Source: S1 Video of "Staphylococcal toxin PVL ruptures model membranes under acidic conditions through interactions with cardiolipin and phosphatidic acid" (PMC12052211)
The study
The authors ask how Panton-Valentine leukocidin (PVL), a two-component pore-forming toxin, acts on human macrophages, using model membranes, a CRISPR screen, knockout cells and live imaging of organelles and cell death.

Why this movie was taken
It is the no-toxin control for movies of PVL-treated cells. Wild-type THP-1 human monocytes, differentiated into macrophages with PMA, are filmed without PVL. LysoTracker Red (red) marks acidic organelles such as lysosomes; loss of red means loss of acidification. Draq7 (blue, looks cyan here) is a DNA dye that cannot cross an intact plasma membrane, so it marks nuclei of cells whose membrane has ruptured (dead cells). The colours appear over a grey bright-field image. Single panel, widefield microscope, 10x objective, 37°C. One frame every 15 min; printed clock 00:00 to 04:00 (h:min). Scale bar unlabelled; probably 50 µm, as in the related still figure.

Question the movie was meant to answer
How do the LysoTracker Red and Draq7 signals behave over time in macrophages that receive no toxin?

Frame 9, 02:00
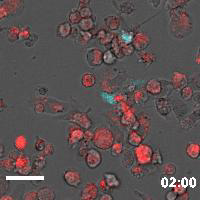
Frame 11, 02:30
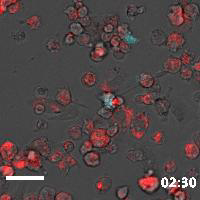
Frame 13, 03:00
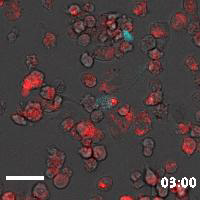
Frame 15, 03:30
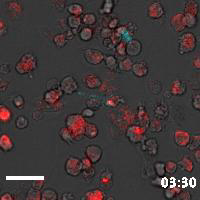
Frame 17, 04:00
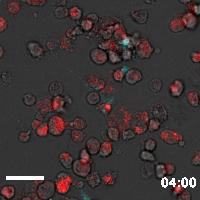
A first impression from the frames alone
Dead chromatin becomes a tether about one scale bar long between two separating cells. Frames: a compact Draq7-positive nucleus at 00:00-01:15 turns granular by 02:30. By 03:30 it is a faint strand with one end at a nearly stationary acidic cell and the other near a granular cell that has moved off, and it breaks into patches by 04:00. Known: exposed chromatin is long, sticky and can be stretched. Inference: living macrophages may unravel dead nuclei mechanically as they separate, so corpse DNA is spread by traction as well as by nucleases. The process occurs without toxin, so similar DNA strands in PVL-treated cells should not automatically be called toxin-induced traps.

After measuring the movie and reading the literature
Dead-cell DNA drawn into strands among macrophages
In an untreated macrophage culture, two of three dead nuclei that could be followed smeared out and one became a strand; in a sharper movie from the same study one DNA bridge lengthened and broke as its two ends moved apart among living cells, but what pulled it was not tested.

The claim that living cells pull this dead nucleus apart is not established. Attachment at both ends was not shown in S1, strand length could not be compared with cell separation there, and the test of whether moving neighbours matter was inconsistent. Actin block, DNase and flow tests cannot be done from these files.

What is seen: a dead macrophage nucleus, compact until 01:15, is elongated by 02:00 and a faint strand at 03:30. Two of the three dead nuclei that could be tracked smear. Along a 28 px line placed by eye, 0.8 of the scale bar, every Draq7 sample is positive and 0.5% of random lines are as bright. One end touches the compact acidic cell. The other has no certain partner: cells change places between frames and the tip at 03:30 looks free. The granular look is unreliable because colour is stored in coarse blocks.

One of five other movies, S7 (bacteria lacking PVL, before mass death), shows one clear bridge. Two lumps of dead DNA among living cells become one body 48 and then 71 px long and break; the ends go on separating and a taper remains for about two hours. Its signal rises from 37,000 to about 57,000 units, so it is not simple loss, but the rise is unexplained. A second nucleus becomes a band nearby. I chose both because they were elongated.

Other measurements go against a simple traction story. Local motion did not predict elongation in early S7 (rho 0.16, 28 tracks), did in early S8 (rho 0.46, 28) and also did in late S7, when most cells were dead. Elongated tracks were not rarer after mass death in S7 (0.21 to 0.29) or S8 (0.07 to 0.20), though objects over 35 px were. In PVL movie S2, 21 of 23 nuclei stayed within 7 px and 15 had median aspect 1.32 or less, yet 8 exceeded 2 at some time. In S3, one nucleus with living neighbours kept its place and shape.

The best account remains sticky chromatin deformed by attached, moving neighbours, at about even odds; spontaneous spreading, engulfment and flow remain open. Fig 4, S12 Fig and the searched text do not report strands. The nearest paper I opened describes cells ensnared in adherent DNA from dying cells. What is left as new is one lengthening and breaking event between macrophage groups. DNA strands can arise without toxin: that is shown by one strand in this control.

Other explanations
1. Spontaneous decondensation and spreading, then dilution or nuclease loss, neighbours incidental (0.20). For: S1 nuclei fade; elongation also occurs after mass death. Against: the one S7 bridge lengthens between separating ends and loses no signal.
2. Engulfment and shredding by a macrophage (0.12). For: the compact red cell stays on the DNA in S1. Against: does not explain the two-ended S7 body.
3. Flow or stage movement (0.08). For: field drift in S1. Against: the S7 ends move in opposite y directions (boxes) while specks stay put by eye.
4. Chance contact of two nuclei (0.06). For: the S7 bridge starts as two lumps; S8 objects are rows of separate nuclei. Against: taper and lengthening in S7.
5. Compression or display artefact (0.04 for the strand; likely for the granular look). For: colour blocks and dimming. Against: full-length positive profile and the sharper S7 example.

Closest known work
Nearest opened: PMC7387414 (passages only): cells ensnared in large adherent DNA discharged by dying cells in protein-free solution. Same: sticky DNA from dying cells holds other cells. Differs: a cell-handling effect; the passage read describes no stretching between moving cells.
PMC6121671 (opened): tumour cells grip NETs through integrins, reduced by DNase 1. Differs: no pulling, no macrophages.
PMC8298094 (passages opened): pioneer neutrophils stretch and release DNA-containing structures; the dying cell acts, not its neighbours.
Abstract only: PMC8732379 (macrophage traps in PMA-THP-1 after eCIRP); PMC12528690 (membrane-encased footprint of death).
Left as new: one time-lapse example of a chromatin body lengthening and breaking between groups of macrophages.

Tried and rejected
Phase-correlation registration (error 0.98-0.997) and patch-vote drift (mostly 2-10 votes) were unreliable. Threshold segmentation misses most of the strand. Counts of elongated objects include touching or separate nuclei and were rejected as strand counts. The neighbour-motion test was inconsistent, and its motion measure may include moving dye objects. Corrected from my first version: S7 signal rises rather than being merely kept; the S7 taper lasts about 2 h, not 1 h; S3 nuclei are not mostly compact; the S2 contrast is weaker than stated.

